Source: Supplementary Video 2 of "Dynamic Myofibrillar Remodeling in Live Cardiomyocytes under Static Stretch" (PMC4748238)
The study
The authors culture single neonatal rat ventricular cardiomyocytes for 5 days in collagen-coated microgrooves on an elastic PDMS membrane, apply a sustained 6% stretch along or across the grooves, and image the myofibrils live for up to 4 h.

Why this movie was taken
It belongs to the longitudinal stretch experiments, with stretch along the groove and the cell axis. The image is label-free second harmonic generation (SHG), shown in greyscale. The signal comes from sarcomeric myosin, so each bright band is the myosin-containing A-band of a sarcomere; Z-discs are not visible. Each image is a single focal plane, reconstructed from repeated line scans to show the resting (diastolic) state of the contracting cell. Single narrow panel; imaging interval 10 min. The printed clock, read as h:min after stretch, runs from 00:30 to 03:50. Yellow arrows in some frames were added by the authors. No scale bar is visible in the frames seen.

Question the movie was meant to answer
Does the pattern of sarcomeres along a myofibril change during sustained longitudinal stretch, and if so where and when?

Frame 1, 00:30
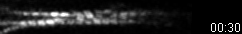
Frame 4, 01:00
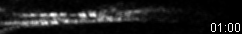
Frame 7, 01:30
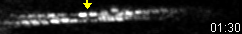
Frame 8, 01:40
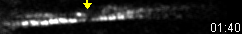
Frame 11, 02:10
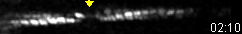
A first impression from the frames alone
The lower myofibril is weak at the marked site before the upper A-bands fail. SEEN: between 01:00 and 01:30 the lower chain is dimmer and thinner beneath the two strong upper A-bands than on either side. The upper pair meanwhile becomes the brightest local structure. At 01:40 the distal upper band disappears and a dark break also crosses the lower chain at nearly the same axial position. INFERENCE: the lower chain may have lost order first, moving load to the upper chain, which then yielded: a sequential failure rather than an independent break. Two myofibrils weak at the same axial position could instead mark a transverse feature such as a Z-disc-level lateral link, a nuclear edge or an unrecognised cell boundary. Focus exchange between the chains could mimic part of the brightness pattern.

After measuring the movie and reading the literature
Dim neighbouring strand did not clearly fail first
In one break in one stretched heart muscle cell, the strand beside the break was relatively dim beforehand but was still visible just after its neighbour lost signal, and a change of focus at that moment means the movie cannot show which strand failed first.

No test here can establish cause, load or the true order of failure: there is one event, one focal plane and no Z-disc marker. The break occurs in 1 of 5 movies.

Two strings of sarcomeres run side by side. The first reader suggested that the lower string weakened first and overloaded the upper, which then failed. The relative dimness of the lower string is real: its ratio to the flanks is 0.73, 0.77, 0.57 and 0.47 from 01:00 to 01:30, though only the last two stand clear of variation elsewhere along it.

Much of that change is the flanks brightening. Along a fixed line the site stays between 94 and 109 while the flanks rise by about half. Separating the strings with a two-Gaussian fit, the lower string beneath the lost band is 350 at 01:00 and 346 at 01:30; beneath the surviving band it falls 14%, from 507 to 437. Measured from 00:30 that second loss is 46%, which favours the first reader, but the strings are poorly separated in those early frames.

The load-transfer idea fares no better. The upper band that brightens by 25% is the one that survives; the band that is lost does not brighten, going from 1091 to 1032. Brightness is not force in any case.

At 01:40 the distal upper band falls from 1032 to 262 while the lower string beneath goes from 346 to 304, then 119 and 40. Taken raw, the upper string goes first and the lower follows. But in that same interval the rest of the upper string dims by half and the rest of the lower brightens by a quarter. Dividing each site by its own string, both fall together (45% and 30%). A notch in the lower string was also present at 01:30. The order is unresolved.

Focus change alone does not easily explain a gap that persists and widens for two hours. The authors stored neighbouring planes but do not show them. In the other movies, two of three measured contain steady dim segments without a break, so dimness does not by itself predict failure.

The paper reports the break and a claimed insertion of two sarcomeres, following one myofibril only. Three Fig. 4 time labels seem to conflict with the movie; image similarity favours the movie order.

Lesions that extend sideways over tens of minutes are known in stimulated myotubes (PMC4726327). At most this is one possible cardiac example.

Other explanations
1. Plane or focus exchange is the main cause of the brightness pattern (about 35%). For: proximal upper area falls 500 to 229 and proximal lower rises 1085 to 1358 exactly at 01:30-01:40; ratio drifts from 1.26 at 00:40 to 0.39; lowest adjacent-frame correlation, 0.80 against 0.90-0.95. Against: a gap lasting two hours beside a bright band. Planes at +/-2 um were stored by the authors but not shown.

2. First reader's sequence, lower fails first and load moves up (about 10%). For: falling ratio; x78-86 lower area -14% from 01:00 and -46% from 00:30 (early part contaminated); notch at 01:30; proximal upper band +25%. Against: lower x88-96 unchanged 01:00-01:30; the upper band that was lost did not brighten; lower still 304 when upper is 262; SHG is not a load gauge. Videos 3 and 4 have dimness without a break.

3. Transverse feature such as a nuclear edge, lateral Z-disc link or cell boundary (about 10%). For: both chains at one level. No marker; cells were isolated.

Laser damage could contribute under any: at 10% stretch or more the authors could not separate stretch from scanning.

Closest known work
Nearest: PMC4726327 (passages opened), live C2C12 myotubes, lesions beginning over a couple of sarcomeres and extending laterally over tens of minutes. Differs: skeletal, electrical stimulation, filamin-C marker. What would be left as new is only a possible cardiac, static-stretch, label-free example, n=1.
PMC4748238 (source, opened): the same event, one chain described.
PMC13574337 (passages opened): sarcomere popping in human cardiomyocytes; brief and reversible.
PMC12239948 (passages opened): fly sarcomere division under tension without breaking the chain.
PMC7650280 (one passage opened): filamin-C lesions, static.
PMC5431221 (not opened): desmin and the lateral lattice.

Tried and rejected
Ridge tracing jumped between chains at the site; replaced by a line fitted to flanks, a moving box and a two-Gaussian fit. My first-draft claims that the lower level was simply flat, that the upper pair did not gain, and that the upper chain broke first were narrowed after a check. The proximal-chain correction is rough, since the two parts of a chain may tilt differently. Duplicate frames are only 22-24. The lower column peak at x78-86 rebounds from 57 to 99 at 02:20 while the fitted area stays low (180, 148), so I attribute the rebound to the upper band moving into that window. Load transfer cannot be tested.

